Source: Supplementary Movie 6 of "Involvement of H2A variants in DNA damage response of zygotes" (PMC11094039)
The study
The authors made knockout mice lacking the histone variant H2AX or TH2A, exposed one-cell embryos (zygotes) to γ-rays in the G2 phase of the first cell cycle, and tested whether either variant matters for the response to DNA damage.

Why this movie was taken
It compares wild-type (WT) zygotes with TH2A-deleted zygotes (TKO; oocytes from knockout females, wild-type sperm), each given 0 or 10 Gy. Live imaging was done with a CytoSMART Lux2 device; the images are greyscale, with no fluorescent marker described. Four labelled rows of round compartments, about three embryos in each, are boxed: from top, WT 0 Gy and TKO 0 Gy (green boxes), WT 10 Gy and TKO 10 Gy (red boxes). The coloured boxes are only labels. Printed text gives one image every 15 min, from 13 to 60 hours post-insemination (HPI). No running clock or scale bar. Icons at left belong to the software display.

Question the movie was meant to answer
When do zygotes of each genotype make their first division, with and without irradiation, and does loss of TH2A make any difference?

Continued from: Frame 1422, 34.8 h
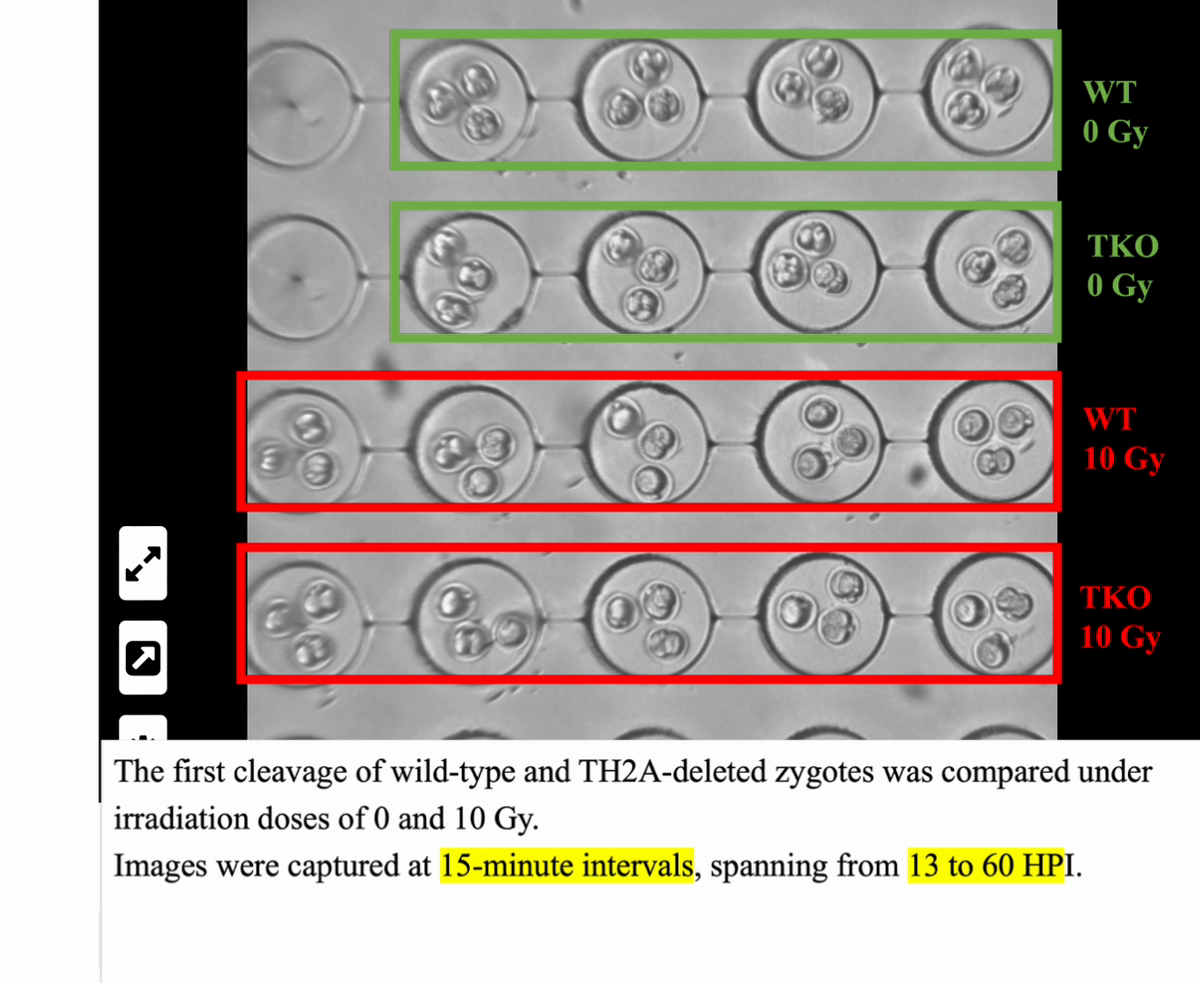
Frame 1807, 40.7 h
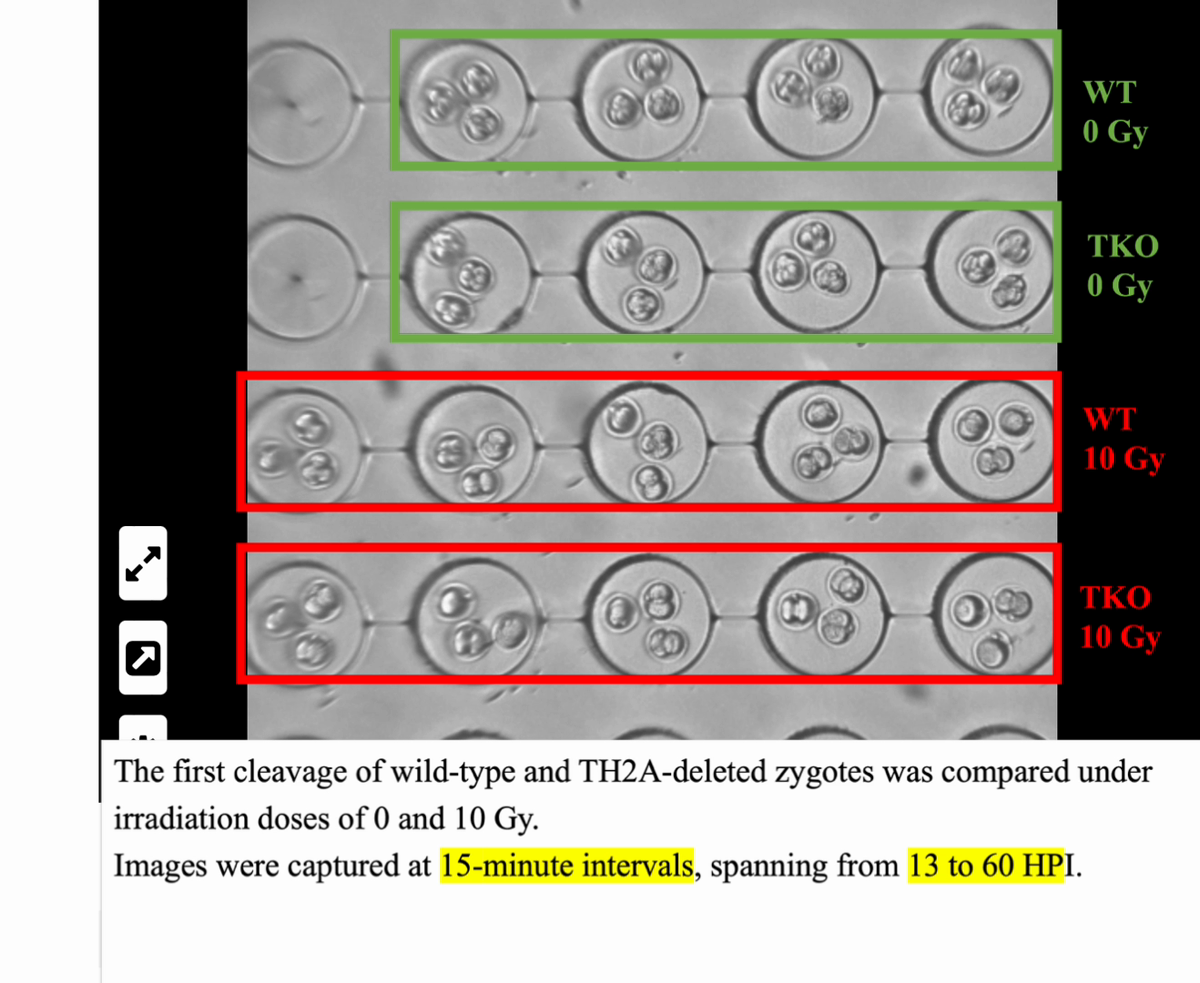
The wave of release continues, now mostly in WT. The lowest cell in the third, second and fourth WT 10 Gy compartments cleaves between about 34.9 and 35.6 h. The out-of-focus upper cell of the third follows at 35.2 h and the upper left cell of the last at 36.5 h. Its edge sister probably cleaves near 36.8 h, with one blastomere above the other, and the right-hand cell of the fourth at 40.7 h, over 26 h after the first controls. Among TKO cells, the left one in the fourth compartment cleaves by 36.7 h, after its interior turned smooth at about 36.0 h, probably as its pronuclei broke down. TKO cells had led at 30.5-32 h, so this WT cluster is not evidence of a difference.

The three early WT dividers gain further lobes at about 36-38 h, some 18 h after their first cleavage. That is close to the second cycle of controls, so these damaged embryos seem to cycle at a normal pace once released. In the first and third boxed unirradiated TKO compartments, the last two-celled embryos also divide, near 36-38 h. Late irradiated cells are thus making their first division while the slowest controls make their second.

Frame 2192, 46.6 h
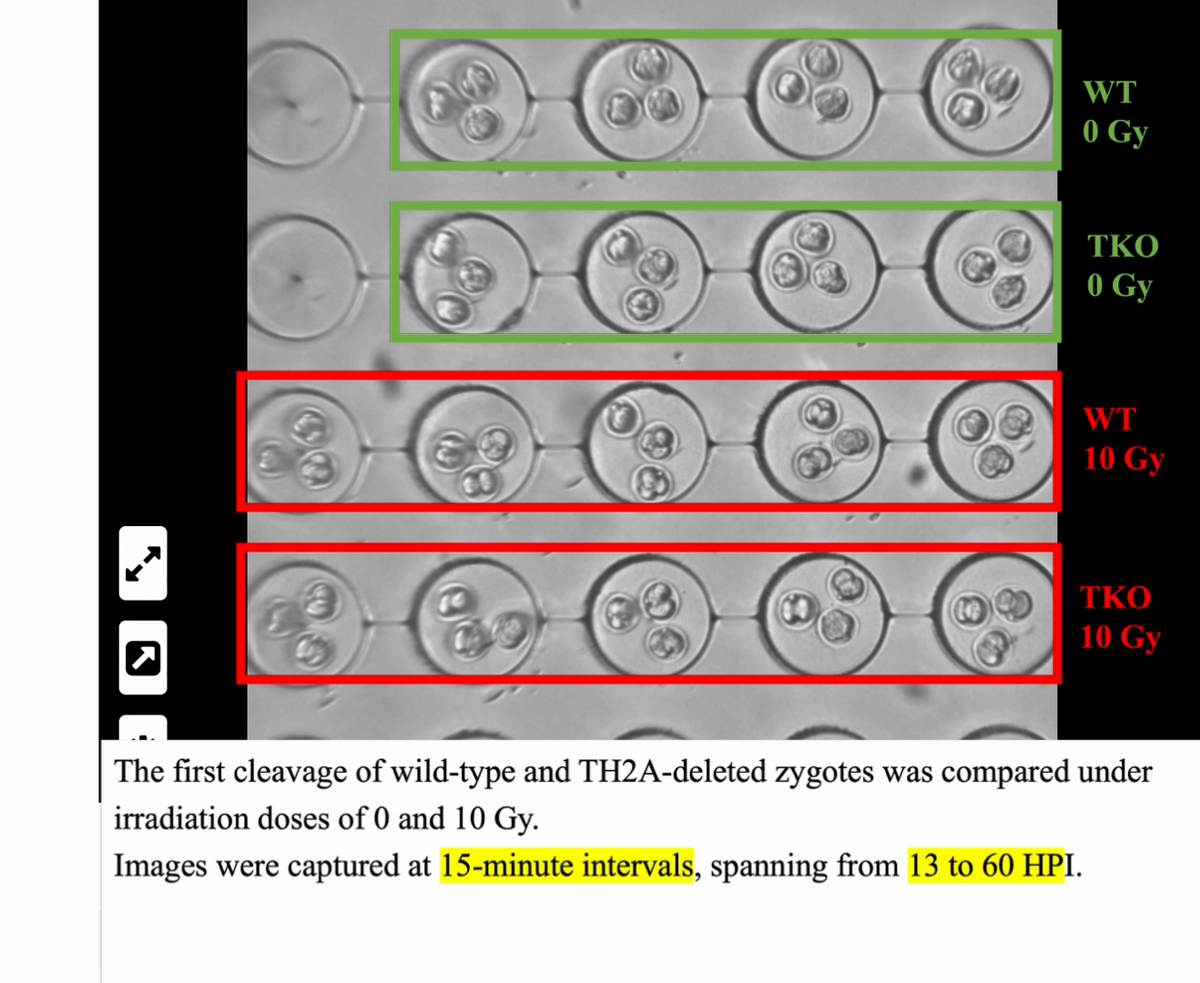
The last single irradiated zygotes leave the block, all of them TH2A-deleted. In the last TKO 10 Gy compartment, the lowest cell cleaves at about 41.2 h and the left cell at 43.0 h; in the second, the upper left cell cleaves at 44.0 h. The ring inside the left cell, probably a pronucleus, had been visible since 13 h and stays until just before cleavage, so that cell was held before mitosis for some 30 h. With one unclear cell in the second TKO compartment, all the others have now cleaved. In the last WT compartment the edge cell slowly shows two lobes at 43-44 h, probably a turn of blastomeres formed near 36.8 h.

Some released embryos already divide again: the lowest in the third WT compartment at 45.5 h, about 10.5 h after its first cleavage, the lowest of the last and uppermost of the fourth at about 44.5 h, and probably TKO embryos in the third and fourth at 43-45 h. Fragmentation of damaged blastomeres could look similar.

Most unirradiated embryos of both genotypes become more finely divided at about 42-46 h, probably their third cleavage, some 11 h after the second.

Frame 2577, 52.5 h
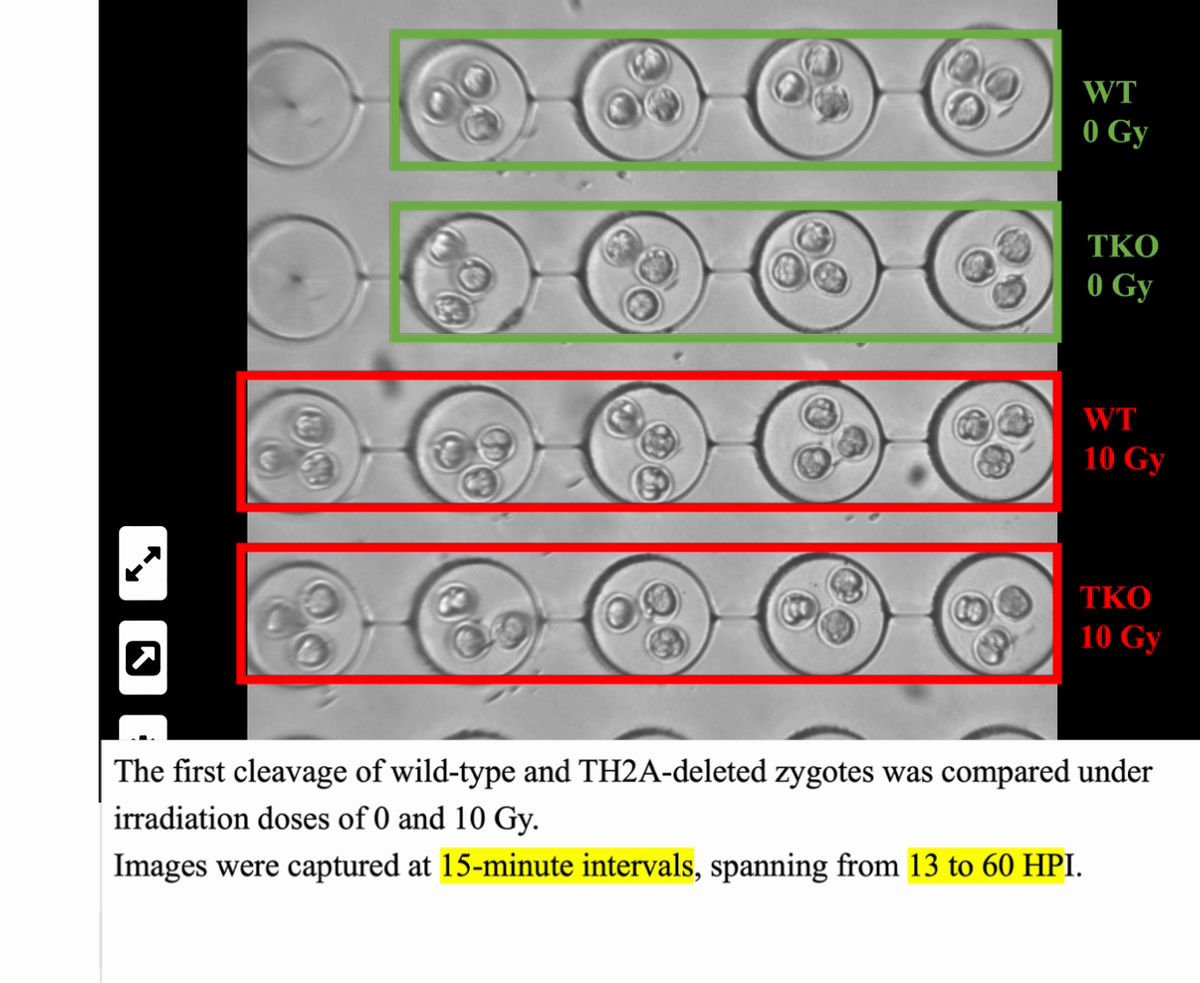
Unirradiated embryos of both genotypes first grow smoother and then break up again. From about 47 to 51 h the blastomere outlines fade and many embryos become evenly grainy balls, which probably marks compaction, as E-cadherin contacts flatten the cells together. Between about 50.5 and 52.5 h several show small separate profiles again; the lowest TKO embryo in the first boxed compartment does so at 52.0-52.5 h. Blastomeres rounding up for a fourth cleavage would look like this, though overlap prevents a count.

Many irradiated embryos now make their second cleavage. In TKO these include the upper ones of the first and last compartments at 47-48 h and the left one of the fourth at 50.5 h, nearly 14 h after its first cleavage. In WT they include the right one of the second compartment at about 48.9 h and the lowest of the second and fourth near 49 h. The right-hand WT embryo of the fourth, two-lobed since 40.7 h, had smoothed before becoming lobed again at about 52.3 h, and the central one of the third is more finely divided by 50 h. Fragmentation could mimic some of these changes. The two genotypes behave alike.

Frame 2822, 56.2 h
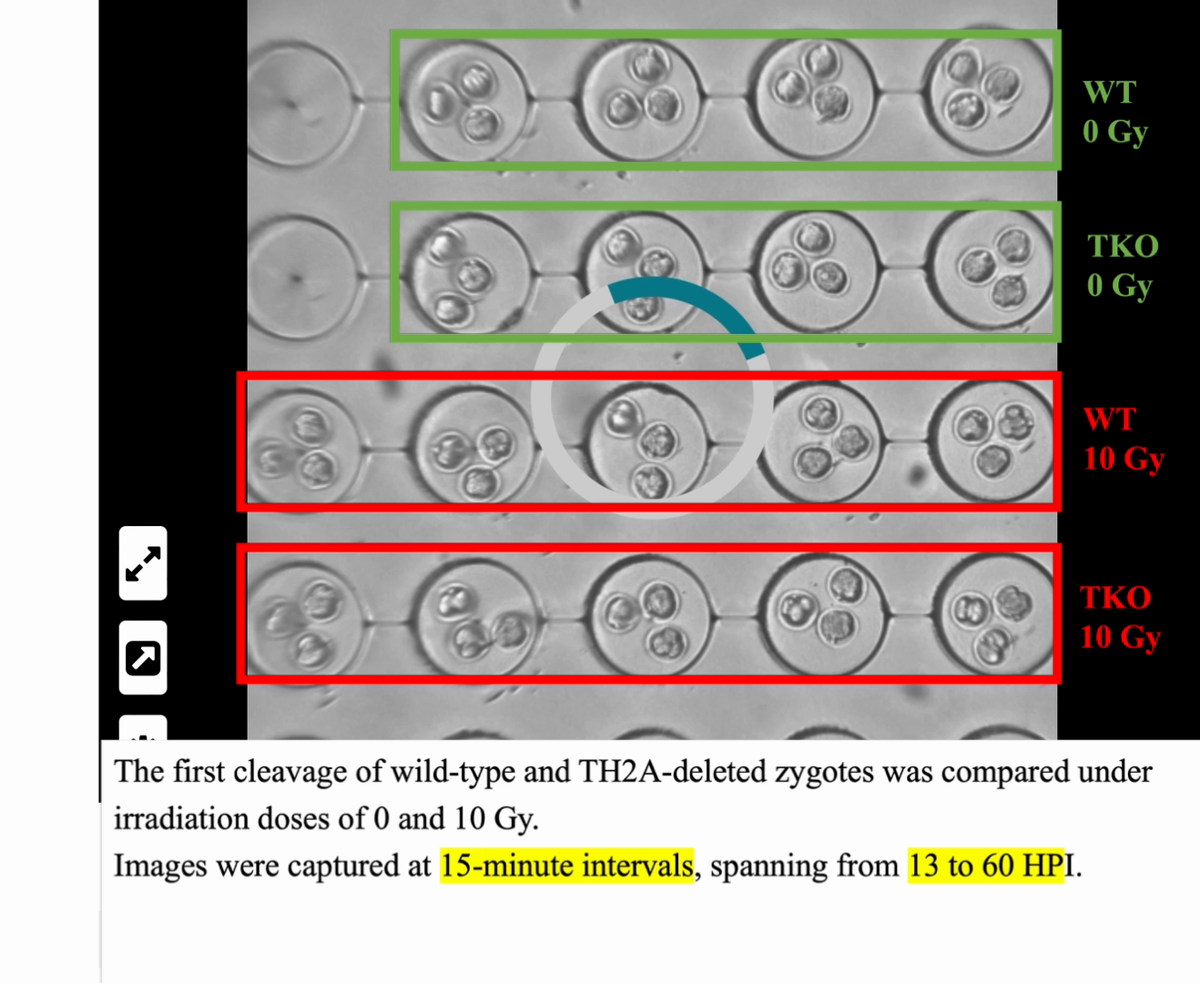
Unirradiated embryos of both genotypes pass through another round of division and close up again. Many show separate small profiles at about 53-55 h and are evenly grainy by 56 h, among them the lowest TKO embryo in the first boxed compartment, whose profiles blur by 53.7 h. Blastomeres probably round up for mitosis, loosening their contacts, and then flatten together again as the embryo compacts.

Irradiated embryos keep cleaving. The left embryo in the third TKO 10 Gy compartment, smooth at 52.5 h, breaks into several profiles at 53.2 h. It had already gained boundaries near 31 and 45 h, so this is probably a further mitosis. The right embryo in the second WT compartment becomes finely lobed near 53 h, about 4 h after its second cleavage. Such a short gap fits daughters dividing out of step, although fragmentation after dividing with broken chromosomes could look the same. The right-hand WT embryo of the fourth stays lobed.

Three TKO embryos that cleaved only at 41-44 h keep two lobes, perhaps because their second cycle is longer or stopped. Nothing else separates TKO from WT.

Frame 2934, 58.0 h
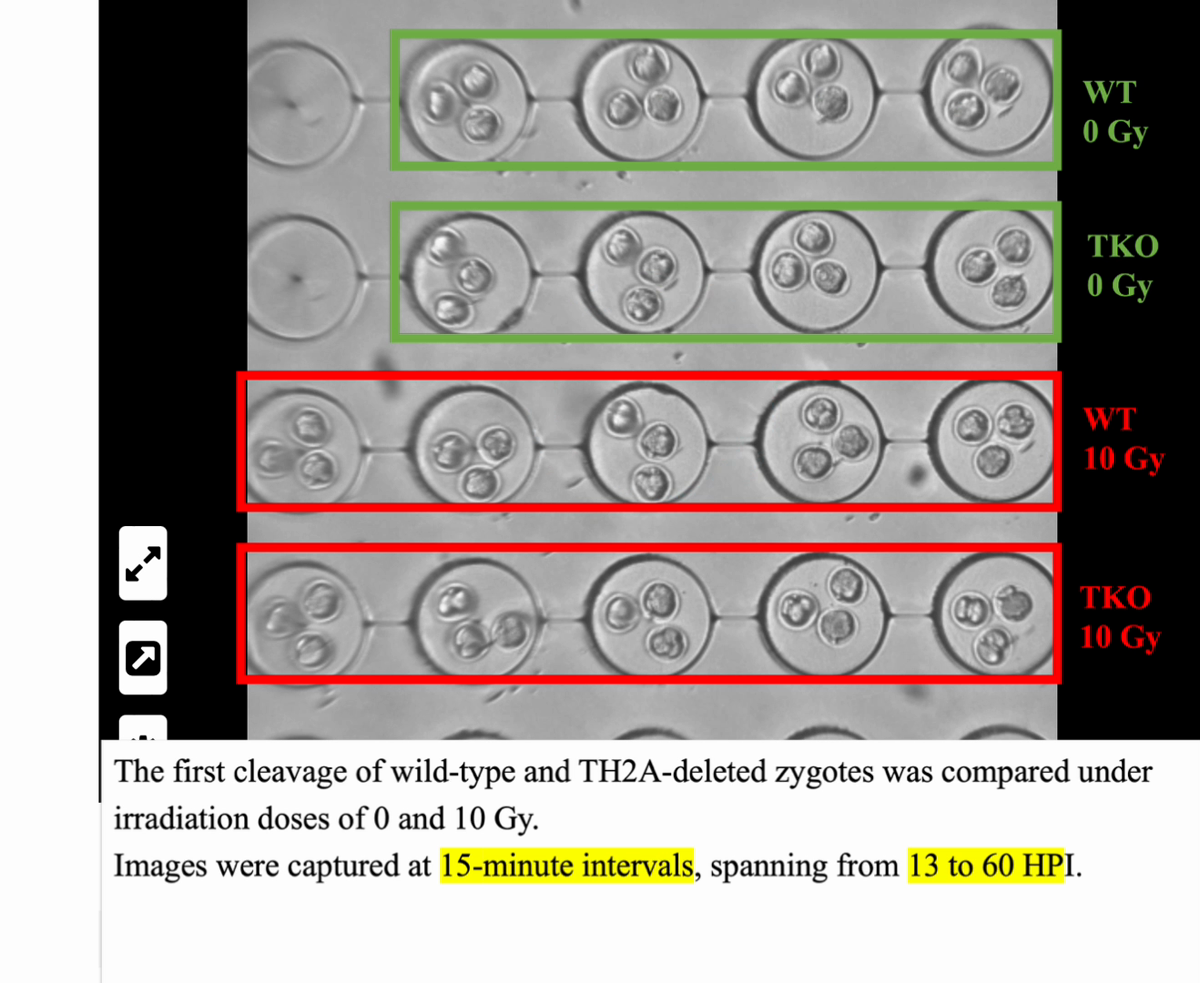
No embryo clearly divides in this step, and the pause is not biological. A loading ring from the display covers part of the field until about 57.9 h, and the embryos outside it do not change at all, so playback was stalled on one image. The apparent 1.8 h without change therefore cannot show that cell cycles slowed. Before the stall, new images came about every 15.7 frames, which at 15 min each means that earlier times lag real time increasingly, by up to about 1.6 h just before the ring. All groups shift together, so their order is unaffected.

Once the ring clears, the lowest unirradiated TKO embryo in the second boxed compartment still has several internal boundaries, consistent with recent mitosis. The edge embryo in the last TKO 10 Gy compartment perhaps looks more compact and evenly grainy at 58.0 h. Its blastomeres may have pressed together or turned, but one image cannot establish either.

The other WT and TKO irradiated embryos keep their subdivided forms, and the three latest TKO dividers keep two lobes. Those forms do not show whether the DNA was repaired.

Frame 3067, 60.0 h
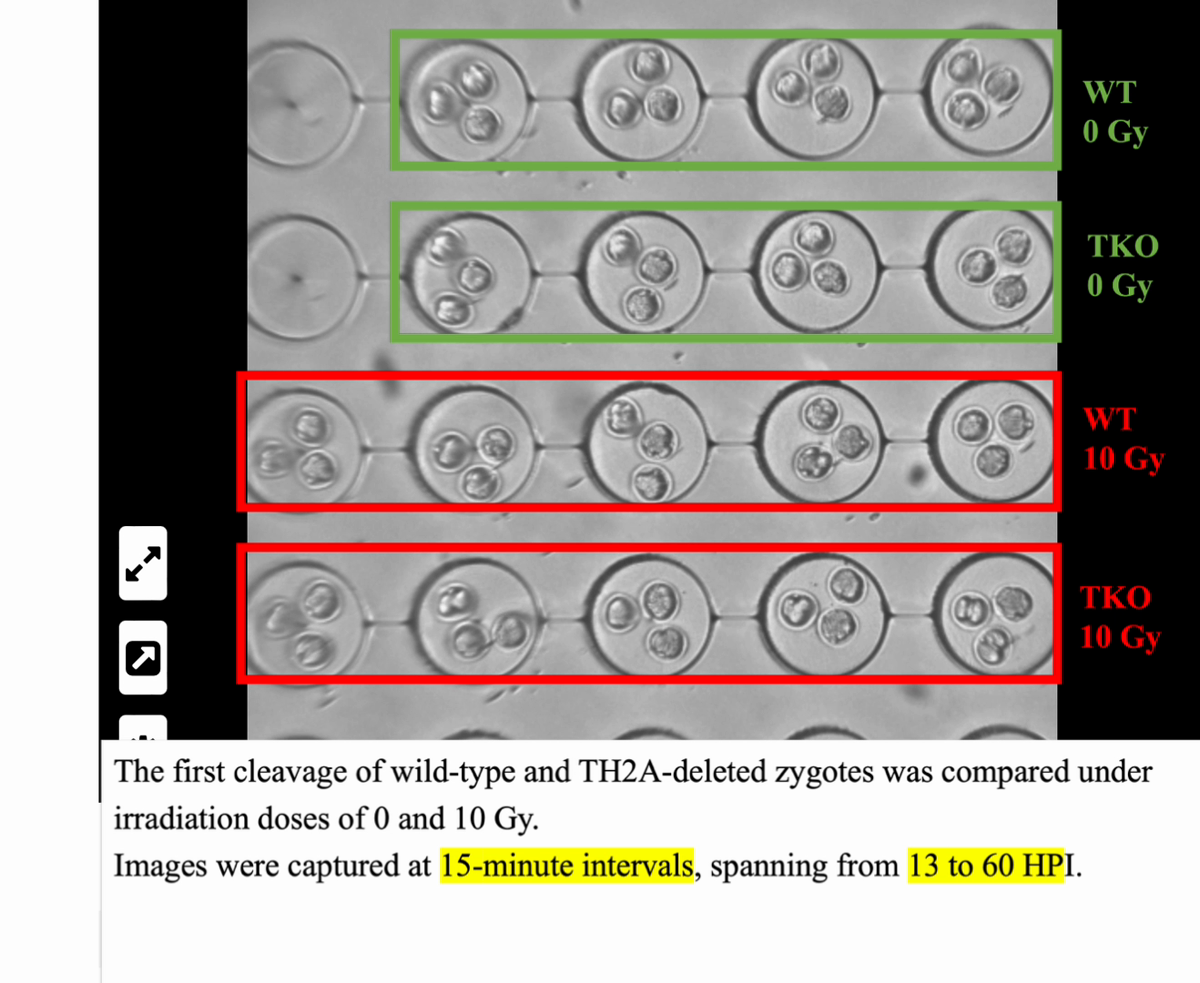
Embryos are still dividing as the movie ends, in the irradiated group too. In the fourth WT 10 Gy compartment, the lowest embryo, which first cleaved near 35.5 h and again near 49 h, is finely grainy at 58.6 h but shows several distinct lobes from 59.0 h to the end. Its blastomeres have probably rounded up and divided again, though fragmentation remains possible. The upper embryo in the third WT compartment keeps two main lobes until 59.7 h and looks more subdivided only at 60.0 h, so that division is tentative. The three TKO embryos that cleaved at 41-44 h still have two lobes.

In the second boxed unirradiated TKO compartment, the lowest embryo does the reverse: its separate profiles merge by 59.0 h into an evenly grainy ball and stay so. Its blastomeres probably flattened together again after mitosis, resuming E-cadherin-dependent compaction.

Overall, 10 Gy delayed first cleavage by about 19 h at the median, with a wide spread from cell to cell, and WT and TKO overlapped at both doses. By eye, maternal TH2A appears dispensable for this timing, though a small effect could be missed.

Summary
Mouse zygotes use oocyte-stored proteins to replicate DNA, pass G2 and activate Cdk1-cyclin B, then cleave within an unchanged zona. At 13.0 h all groups looked one-celled. Unirradiated zygotes of both genotypes cleaved between about 13.3 and 15.4 h, stayed two-celled while the embryonic genome activates, and made their second cleavage mostly at 31-34 h. They probably cleaved a third time at 42-46 h, smoothed as if compacting at 47-51 h, and divided again at 51-55 h.

After 10 Gy, zygotes stayed round and intact. In a few, a probable pronucleus persisted until shortly before cleavage, which fits a block before mitosis. ATM-Chk1 activation accompanies G2/M arrest in zygotes fertilised with oxidised sperm (PMC3769350); no marker shows it here. Four cells escaped at 17.6-19.2 h, then none for about 11 h. Twenty-two followed between 30.5 and 36.8 h and the last four at 40.7-44.0 h, a few of these calls being only probable. Most later subdivided again, by mitosis or fragmentation. Division does not prove that their DNA was repaired.

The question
Largely answered by eye. Irradiation clearly delays first cleavage: by 26.4 h all 0 Gy embryos had cleaved, but only four of 30 irradiated ones. Without irradiation, median first cleavage was about 14.4 h in WT and 14.2 h in TKO. After 10 Gy it was about 33.7 h in WT (range 17.6-40.7) and 33.2 h in TKO (18.5-44.0), and in each genotype 11 of 15 cells cleaved in the main wave. I therefore see no TH2A effect. About 12 control and 15 irradiated embryos per genotype, overlapping blastomeres and one unclear TKO cell mean that a modest difference could be missed. A playback stall makes times before 56 h up to about 1.6 h too early, equally for all groups. Sperm-derived TH2A also remains possible.

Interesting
First, release came in bursts. A few cells escaped within about 6 h of the first controls, then none until most cleaved at 30.5-36.8 h, when controls made their second cleavage. Perhaps a cell that misses its first mitosis must wait for the next turn of a cell-cycle or developmental timer; a similar repair time in most cells is an alternative. I am fairly sure of the bursts, not of the cause. Varying the time of irradiation while following a Cdk1 sensor and 53BP1 foci would show whether the wave follows insemination or damage.

Second, many late dividers subdivided again about 11-17 h after first cleavage, whereas controls took about 17-18 h, as did the three early WT dividers. Developmental timing may have continued during the arrest, shortening the next cycle. Confidence is moderate because fragmentation looks similar. H2B-mCherry imaging with EdU and embryonic transcription assays would distinguish these.

Third, 10 Gy cells showed no obvious lysis through 60 h, even when arrested for about 30 h. Mouse zygotes are reported not to activate apoptosis after DNA damage (PMC3576397). Yet the three TKO cells that cleaved last, at 41-44 h, never visibly divided again. I am fairly confident of survival, not of later health. Caspase and membrane-integrity dyes, with culture to blastocyst, would test it.

